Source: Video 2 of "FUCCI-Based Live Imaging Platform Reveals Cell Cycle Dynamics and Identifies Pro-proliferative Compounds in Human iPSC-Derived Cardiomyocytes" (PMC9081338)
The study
The authors put a fluorescent cell cycle indicator (FUCCI) under the cardiomyocyte-specific TNNT2 promoter in a human induced pluripotent stem cell line (CRTD5), differentiate the cells into cardiomyocytes, and use live imaging to study their cell cycle and test compounds.

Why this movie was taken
It is one of three example recordings from the single-cell tracking of these cardiomyocytes, plated at day 30 of differentiation; no compound treatment is described for this tracking. Single panel: brightfield (grey) with fluorescence overlaid. Nuclear mCherry-Cdt1 (red) reports G0/G1, mVenus-Geminin (green) reports S/G2/M, both together (yellow) report G1/S; neither is present at the end of M and very early G1. Only cardiomyocytes should carry the reporter. The methods state one image every 20 min for 72 h; no clock or scale bar is visible in the first and last frames.

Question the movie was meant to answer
How does the reporter signal in a cardiomyocyte change over time, and what becomes of that cell and its nucleus?

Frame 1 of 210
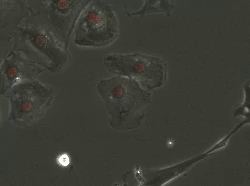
These are human iPSC-derived cardiomyocytes, about a month into differentiation, when most cells are leaving the cell cycle but some can still re-enter it. The TNNT2 promoter limits the reporter to cardiomyocytes, and regulated proteolysis gives it its timing. In FUCCI systems generally, the Cdt1 fragment accumulates in G0/G1 and is destroyed once S phase begins, while the Geminin fragment builds up through S/G2/M until APC/C removes it at mitotic exit. Following single cells can show what the reporter alone cannot: whether a cycling cardiomyocyte divides into two, fails cytokinesis and becomes binucleate, or replicates its DNA without dividing and becomes polyploid.

At the start, every labelled cardiomyocyte is in G0/G1: all the visible reporter nuclei carry mCherry-Cdt1, and none shows detectable mVenus-Geminin. Cdt1 cannot separate lasting quiescence from a G1 pause before S phase. The cells are flat and spread, some touching neighbours and others with free edges. One has two abutting nuclear profiles, so it is probably already binucleate, though a lobed nucleus is possible. The slender, elongated cells lack reporter and are probably non-cardiomyocytes. The rounded, highly refractile, unlabelled body is more likely a dead or detached cell than a mitotic cardiomyocyte, although mitotic exit could also leave a cell reporter-negative.

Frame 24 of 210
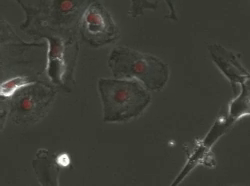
These cardiomyocytes remain in G0/G1 and change shape without entering the cycle. Over roughly 7 to 8 h at the stated interval, every tracked nucleus keeps mCherry-Cdt1 and none gains detectable mVenus-Geminin, so no S phase entry has been reported yet. Cdt1 also brightens about 1.3- to 1.9-fold, least in the upper cluster cell. Stable Cdt1 can build up while SCF-Skp2 stays inactive, although changing reporter expression could contribute; bleaching is not limiting.

Two cardiomyocytes in the cluster narrow and thicken gradually, their edges becoming strongly refractile, as a broad, flat region of cytoplasm without a visible labelled nucleus comes to lie between them. They may be squeezed by that neighbour or pulling in their own edges through actomyosin tension and loss of adhesion. Mitotic rounding is unlikely, because Cdt1 persists and Geminin is absent. The lower cell of the isolated pair withdraws its long extension early but keeps its contact with its partner.

The two abutting nuclear profiles stay together while the cytoplasm around them thickens, so binucleation remains probable. The slender unlabelled cells migrate and remodel much faster, as fibroblast-like cells would. The rounded body has neither moved nor respread, which supports death over mitosis.

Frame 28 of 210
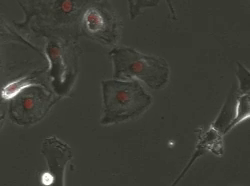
The cardiomyocytes stay in G0/G1 while their edges remodel. Over about 80 min at the stated interval, every tracked nucleus keeps mCherry-Cdt1 and none gains detectable mVenus-Geminin.

The two narrowed cardiomyocytes in the cluster now behave differently. One loses much of its refractile margin and pushes a broader foot from its lower end, so it is partly flattening again. Its neighbour stays thick and draws its outer end into a compact, rounded tip. Reversible narrowing under Cdt1 fits changing adhesion and cortical tension better than mitotic rounding. In the cell with two nuclear profiles, the thick perinuclear zone closes into a more complete ring, and the profiles become harder to separate.

Below the cluster, an unlabelled cell advances behind a ruffling lamellipodium, typical of actin-driven migration. The rounded body, previously still, shifts abruptly onto this cell and then back along it. It was probably caught and carried rearward on the cell surface, though drift is possible; it still shows no respreading.

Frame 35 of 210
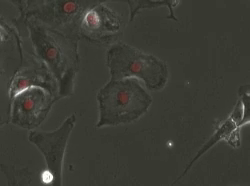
The cardiomyocytes are still in G0/G1, and both narrowed cells in the cluster have now respread. Over about 140 min at the stated interval, every tracked nucleus keeps mCherry-Cdt1 and none gains detectable mVenus-Geminin. Their narrowing was therefore a reversible shape change, not a step toward mitosis.

The upper cell loses its refractile margins first. The lower one opens from a rod into a flat cap over its round neighbour, keeping a thick, bright border only where they meet. The broad flat cytoplasm between them gives way, with its largest withdrawal at the end. This strengthens the idea that it was squeezing them, although their own spreading may have pushed it back.

The cell with two nuclear profiles pulls its outer lamella into dark folds, probably through actomyosin contraction. The unlabelled migrating cell extends two protrusions with a concave edge between them and nears the cluster, while the rounded body stays behind without respreading.

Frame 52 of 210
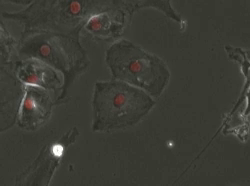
The cardiomyocytes remain in G0/G1, now roughly 17 h in at the stated interval: every tracked nucleus keeps mCherry-Cdt1 and none gains detectable mVenus-Geminin.

The isolated pair settles into a flatter contact. The lower cell spreads at its corners, and the thick, curved ridge between the cells becomes a low, nearly straight border, probably as adhesion and tension balance across it. In the cluster, the upper cell fans out while the cap-shaped cell compacts below it. The round cell narrows and its outer edge straightens and thickens where flat cytoplasm now lies against it, so pressure from neighbours or active contraction could explain it.

In the other cell, the perinuclear ring thins and two nuclear profiles separate clearly again, strengthening the case for binucleation that predates the movie.

The unlabelled migrating cell retracts quickly after nearing the cluster, perhaps through contact inhibition, then later protrudes again. The rounded body advances with it, supporting passive transport.

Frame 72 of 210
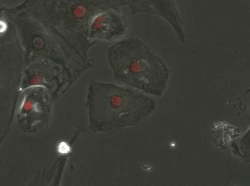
One cardiomyocyte has probably left G1. Roughly 20 to 24 h in, at the stated interval, the upper cluster cell loses mCherry-Cdt1: its nucleus dims progressively over the second half of this interval and is almost unlabelled now. The nucleus keeps a clear outline and the cell stays flat, so this is not mitosis. Neighbouring nuclei keep their signal, which argues against bleaching or a general focus shift. In FUCCI systems, SCF-Skp2 targets the Cdt1 fragment for degradation at S phase onset, so DNA replication may be starting. mVenus-Geminin is not yet detectable, however, and only its rise would exclude reporter silencing.

Below it, the border between the cap-shaped and round cells reverses curvature, bulging into the cap cell, probably because the round cell's tension or pressure now dominates. The round cell's nucleus appears more compact and its Cdt1 more concentrated, so it remains in G0/G1. The isolated pair and the probable binucleate cell also keep Cdt1.

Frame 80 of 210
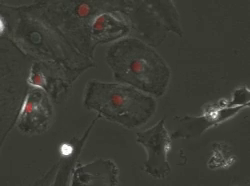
The upper cluster cardiomyocyte has probably entered S phase. Over about 160 min at the stated interval, its nucleus loses the last visible mCherry-Cdt1 and takes on a very faint tint consistent with early mVenus-Geminin. That order fits replication onset better than reporter silencing, but the tint is near the detection limit and needs to strengthen. The nucleus stays intact and the cell flat, as expected well before mitosis. All other tracked nuclei, including the probable binucleate pair, keep Cdt1.

Below it, the cap-shaped cell draws in around its nucleus and thickens on one side, while its arched border with the round cell tilts and bends, so tension between them has probably shifted again. In the isolated pair, the lower cell withdraws a corner within about 40 min of a slender unlabelled process reaching it; the process lengthens to follow, suggesting contact-triggered retraction. Another unlabelled cell, or pair of cells, crawls in behind a broad lamella that nearly detaches from the rear, sweeping up a small particle, which suggests fast fibroblast-like migration.

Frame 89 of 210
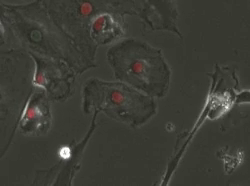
The upper cluster cardiomyocyte appears to continue through early S phase. Over about 3 h at the stated interval, its nucleus stays Cdt1-negative and holds a faint mVenus-Geminin signal above the surrounding cytoplasm, slightly stronger than at first. A persistent nuclear signal that follows Cdt1 loss makes reporter silencing unlikely; this cell also had the dimmest Cdt1, so it probably expresses the reporter weakly. The nucleus is intact and the cell flat, with no sign of mitosis. Every other tracked nucleus keeps Cdt1.

The probable binucleate cell pulls its pointed lamella into a compact, rounded body late in the interval. Cdt1 persists, so contraction or reduced adhesion explains this better than mitotic rounding. Broad flat cytoplasm now presses along the cap-shaped cell, which spreads a lobe on its opposite side. In the isolated pair, the retracted lower cell re-extends beside the slender process despite continued contact, so contact alone does not sustain retraction.

Unlabelled cells converge, elongate and slide past one another within hours. A granular mass travels out and back with them, either a perinuclear region or carried debris.

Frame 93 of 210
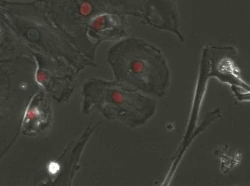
The upper cluster cardiomyocyte holds its early S phase state. Over about 80 min at the stated interval, its nucleus stays intact and Cdt1-negative and still carries faint mVenus-Geminin. The signal does not build and dips slightly by the end, but such a small change need not mean a change in cycle state: a weakly expressed reporter near the detection limit would look the same. All other tracked nuclei keep Cdt1.

The probable binucleate cell opens a smooth-edged lobe from its compact body, so its rounding is partly reversing, as expected for contraction or reduced adhesion. Between the cap-shaped and round cells, the broad bright border shrinks as the round cell tapers toward the contact, probably from a shift in tension or adhesion.

Beside the isolated pair, the slender process thins and withdraws, while the lower cell stays spread. The elongated unlabelled cell keeps a broad lamella and sprouts a side branch within about 40 min. The granular mass moves away with the neighbouring cell, so it probably belongs to or is carried by that cell.

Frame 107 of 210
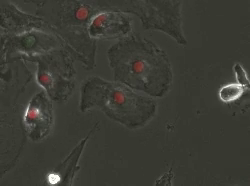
The upper cluster cardiomyocyte is now clearly in S/G2: over roughly 4.7 h at the stated interval, mVenus-Geminin roughly doubles in its nucleus and becomes unmistakable, while Cdt1 stays absent. Geminin accumulates because APC/C-Cdh1 is off, but the signal cannot separate S phase from G2. It became clear about 8 h after Cdt1 disappeared, following a long faint phase, so weak expression probably hid much of its early rise.

Late in the interval this cell also narrows, and refractile margins form on both sides of its nucleus. Other cells narrowed reversibly under Cdt1, and this nucleus remains intact, so contraction is as plausible as early mitotic rounding. All other tracked nuclei keep Cdt1, including the probable binucleate pair, whose cell elongates.

Among the unlabelled cells, the granular mass leaves with its own lamella, so it is probably that cell's thick perinuclear body. Another flat cell apparently contracts into a refractile oval within about 40 min.

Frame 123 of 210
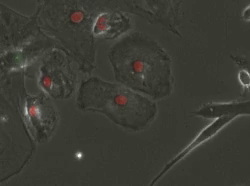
The upper cluster cardiomyocyte is still in S/G2/M, and its nucleus may now be condensing. Over roughly 5.3 h at the stated interval, mVenus-Geminin persists without Cdt1, so APC/C has not yet cleared it and mitotic exit is not reported. The nucleus shifts outward as the cell thickens beside it. In the last hour its Geminin area shrinks and turns patchy between bright, close-set margins. That could be the approach to mitosis, or a nucleus squeezed by contraction; no division is visible.

All other tracked nuclei keep Cdt1. The probable binucleate cell shortens and its two profiles turn and separate clearly, further supporting two G0/G1 nuclei. The cap-shaped cell rounds out, and its neighbour broadens again.

The unlabelled refractile oval respreads within about an hour and crawls off. Two daughters are not resolved, so transient contraction is likelier than mitosis. It meets another migrating cell, and both elongate along each other.

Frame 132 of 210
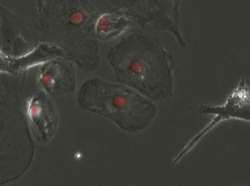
The first cycling cardiomyocyte probably enters mitosis and begins to divide at the field edge. Over about 3 h at the stated interval, its mVenus-Geminin nucleus slides outward and reopens into a larger oval, so its earlier narrowing was probably squeezing. Geminin then vanishes within one 20 min step while the nucleus still lies wholly in view, and too quickly for its drift to have carried it out. The cell then becomes a narrow body with strongly refractile margins. That pairing fits nuclear envelope breakdown, which disperses the reporter, followed by APC/C degradation.

Within about an hour, notches form in both refractile margins near the field edge, probably a cleavage furrow, and a tapered half with a broad lobed end extends inward. Part of the cell lies outside the field and no chromosomes are labelled, so an intruding unlabelled cell remains possible.

The cap-shaped cell beneath compacts and the round cell narrows into an oval, probably under contact pressure or their own tension. All other tracked nuclei, including the probable binucleate pair, keep Cdt1. Among the unlabelled cells, a long process thins, shortens abruptly and partly re-extends, with a lobed or granular thick region beside it.

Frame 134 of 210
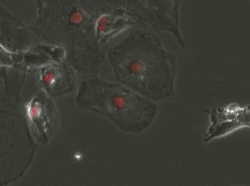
The upper cell of the isolated pair has begun to lose Cdt1, the first step toward S phase. Its signal falls by about a tenth in these 40 min and now stands nearly a third below its level of under 3 h earlier, while its touching partner holds steady, which argues against bleaching or focus. The single-nucleus cell beside the probable binucleate one has started a smaller decline. mVenus-Geminin is not yet secure in either. The remaining tracked nuclei keep Cdt1.

The inward half of the first cycling cell loses its refractile margins and starts to flatten, as a daughter leaving mitotic rounding would; no reporter is visible in it, also expected just after mitosis. In the last 20 min, broad flat cytoplasm appears to pull back from the narrowed oval cell, which keeps its shape and refractile margin, so its own tension now seems more likely than neighbour pressure.

The unlabelled cell reorganises fastest. It first loses its short branch and broadens its long process behind a ragged, probably ruffling edge, while the tip stays nearly fixed. The tip then pulls back and a lamella fills the space behind it, as if adhesion there had released. The granular mass stays at the process base, supporting a thick cell region.

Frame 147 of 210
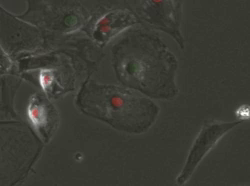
Two cardiomyocytes cross G1/S within about 4.3 h at the stated interval. The upper cell of the isolated pair and the single-nucleus cell beside the probable binucleate one each pass from mCherry-Cdt1 through a mixed signal to weak mVenus-Geminin alone; the isolated-pair cell leads slightly. This confirms the earlier hint. The overlap is what FUCCI gives when APC/C-Cdh1 turns off, letting Geminin rise before Cdt1 is fully degraded at replication onset. Both nuclei stay intact in flat cells, so S phase is likely, with no mitosis. The lower partner keeps Cdt1 despite their shared border, so contact alone does not synchronise them.

The probable binucleate nuclei remain in G0/G1, and another Cdt1-positive nucleus enters view. The cap-shaped cell thickens around its nucleus under Cdt1, again favouring contraction.

Among the unlabelled cells, a gap opens between two arms; one withdraws while the other narrows into a spindle. The granular mass becomes a discrete refractile sphere, so I now favour an attached rounded cell or debris over a thick cell region.

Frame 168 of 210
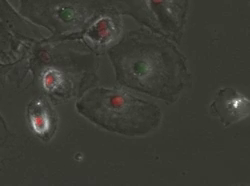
The two cardiomyocytes that crossed G1/S are progressing through S/G2: over about 7 h at the stated interval, mVenus-Geminin builds up in both nuclei without Cdt1, so APC/C-Cdh1 stays off. Intact nuclei and flat cells give no sign of mitosis. The lower partner of the isolated pair still keeps Cdt1.

Above the cap-shaped cell, weak Cdt1 gradually emerges in a nucleus as its narrow, refractile cytoplasm flattens. This cell lies where the inward half of the first cycling cell respread, and early in the interval a thin, kinked strand still runs from it toward the field edge, like an intercellular bridge. Cdt1 becomes visible about 7 h after the apparent furrow, as expected for a daughter re-entering G1. A daughter of the first cycling cell is therefore the most likely identity, although it carried no reporter in between and its sister is out of view.

The probable binucleate cell rounds up late, keeping both Cdt1-positive profiles, which favours contraction over mitosis. Flat cytoplasm withdraws beside the oval cell, yet it stays narrow, supporting intrinsic tension.

The unlabelled spindle leaves without the refractile sphere; a spread cell with a bright granular centre later appears there, either respread or carrying debris.

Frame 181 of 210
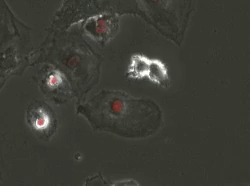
The upper cell of the isolated pair enters mitosis and appears to be dividing, the clearest mitosis so far. After about 12 h of Geminin alone, its signal turns patchy and its flat margins draw in. Its nuclear Geminin then disappears within 20 min as the cell rounds, leaving only a very faint diffuse tint in the cell body. That fits nuclear envelope breakdown releasing the reporter. About an hour later the body has two lobes and a narrow waist, best explained by a cleavage furrow after chromosome segregation, and the tint is gone, as expected once APC/C degrades Geminin at anaphase. Abscission is not shown, so the furrow could still regress and leave a binucleate cell; blebbing death is less likely after this sequence.

The other cycling cell follows within about 20 min. Its nucleus reaches the field edge, its compact Geminin spot gives way to a broad faint haze in granular cytoplasm, and its margins turn refractile. It has probably entered mitosis too, although much of it lies out of view and no furrow is seen.

The lower partner stays flat and Cdt1-positive. The weak Cdt1 nucleus persists in a spreading cell, supporting G0/G1. The unlabelled cell carries its bright centre with it as it crawls past.

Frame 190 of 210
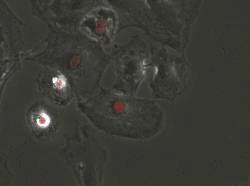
The upper cell of the isolated pair has completed furrow ingression, and its two daughters leave mitotic rounding while still joined by a thin bridge. Within about 40 min at the stated interval, both halves lose most of their refractility and spread outward in opposite directions. They flatten more slowly over the next 2 h or so as adhesion is rebuilt, reaching neighbouring cells, including the old Cdt1-positive partner. This rules out blebbing death. The waist has narrowed to a fine, kinked strand, probably an intercellular bridge with a midbody. So thin a link makes regression less likely, but late bridge failure could still rejoin the halves, and abscission is not shown.

Both daughters lack visible reporter, as expected in very early G1: APC/C has probably degraded Geminin, and Cdt1 has not yet reaccumulated. Their nuclei are too indistinct to count securely. The other cycling cell, at the field edge, also loses its last diffuse Geminin, draws in with refractile margins and then leaves flat cytoplasm around the probable binucleate cell, matching a mitosis that is mostly out of view.

The other tracked nuclei keep Cdt1. The probable binucleate cell partly flattens and still shows two profiles, again favouring reversible contraction. An unlabelled cell crawls in behind a ragged lamella, then its front thins.

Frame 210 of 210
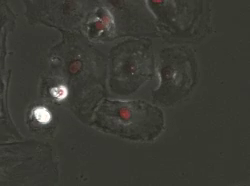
The isolated-pair cardiomyocyte has produced two daughters, both now in G1. Over about 6.7 h at the stated interval, they flatten beside each other and the bridge stops being resolvable, so abscission is likely although the cut itself is not seen. mCherry-Cdt1 returns in one nucleus per daughter, first as a trace about 4 to 5 h after the furrow and more clearly by about 7 h. Its return fits gradual reporter accumulation once SCF-Skp2 activity is low. Geminin stays absent and a border and gap separate the two cells at the end, so this cell most likely completed cytokinesis into two mononucleate cardiomyocytes rather than becoming binucleate or polyploid. Late fusion of the halves after the movie cannot be excluded. The old partner keeps Cdt1.

Dim Cdt1 nuclei appear on either side of the probable binucleate cell at nearly the same time as those in the daughters. They are probably the daughter nuclei of the other cycling cell, whose mitosis was mostly out of view, but whether it cut into two cells cannot be seen.

The oval cell rounds into a highly refractile body and its Cdt1 becomes hidden or lost. Without prior Geminin, contraction, detachment or early death is likelier than mitosis. The cap-shaped cell's refractile lobe swells, perhaps a bleb. The probable binucleate cell ends with two distinct Cdt1-positive profiles.

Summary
The TNNT2 promoter limits the reporter to cardiomyocytes, and timed proteolysis makes it report the cycle: the Cdt1 fragment falls as S phase starts, and Geminin lasts until APC/C removes it around mitotic exit. Assuming 20 min per frame, all tracked cardiomyocytes stayed in G0/G1 for about 22 h, contracting and respreading, while Cdt1 generally brightened. The upper cluster cell then lost Cdt1 by about 25 h, kept faint Geminin from about 26 h and showed it clearly by about 33 h. At about 42 h its Geminin vanished in one frame and it narrowed, probably in mitosis at the field edge; a likely daughter regained weak Cdt1 from about 50 h.

Two more cells began losing Cdt1 at about 42–44 h and carried Geminin alone by about 47–48 h. The one in the isolated pair lost nuclear Geminin as it rounded at 59 h and furrowed by 60 h. Its halves respread within an hour, and Cdt1 reappeared in both by 64–67 h. The other probably entered mitosis within about 20 min of it, mostly out of view. The pair's partner and the probable binucleate cell kept Cdt1. Unlabelled, fibroblast-like cells migrated among them.

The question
The movie answers this clearly for one cell and probably for two more. In the isolated-pair cell, Cdt1 alone gives way through a mixed signal (about frames 134–141) to Geminin alone (142–177). Nuclear Geminin is lost at rounding (178), a furrow follows (181), and two reporter-negative halves respread. Each has one dim Cdt1 nucleus by 204. Geminin alone lasted about 12 h, and rounding to furrow about 1 h. The cell most likely divided into two mononucleate daughters. Chromosomes and the abscission cut were not seen, and ploidy was not measured. In the paper's companion movie of binucleation, both halves of a mitotic cell also respread and regained Cdt1 before sharing one cytoplasm, so Cdt1 return alone does not prove division; here the thin bridge and the final border support it. Two other cyclers (Cdt1 loss at 67–75 and 127–145) probably reached mitosis, but cytokinesis is not secure. The remaining tracked cells show no S phase entry. So few cells give no division rate.

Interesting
First, two touching cardiomyocytes differed: one divided while its partner kept Cdt1 throughout. Cell-intrinsic state, such as CDK activity, p21 or maturity, may matter more than shared surroundings. The difference is certain, the cause a guess. Tracking many pairs with a CDK2 sensor, then staining for p21 and sarcomere markers, would test it.

Second, the three cells that gained Geminin were flat at entry, and the first had respread after narrowing. Cells that stayed thick kept Cdt1. Spreading might permit entry, perhaps through YAP, but confidence is low because the flat partner also stayed in G0/G1. Micropatterns of different area with YAP imaging would test this.

Third, the two later cyclers crossed G1/S less than an hour apart and lost nuclear Geminin within about 20 min of each other, whereas the first took about 17–18 h from Cdt1 loss to Geminin loss. A shared cue could align the later two, but two cells may coincide by chance. The first also had under half their peak Cdt1, so weak expression probably explains its late clear Geminin. In mouse immune cells, high and low Cdt1 reporter levels mark G0 and cycling G1 [PMC3774768]; here two cells with bright Cdt1 still entered S phase, so brightness alone did not predict exit. Adding PCNA imaging and following more neighbours would separate these possibilities.

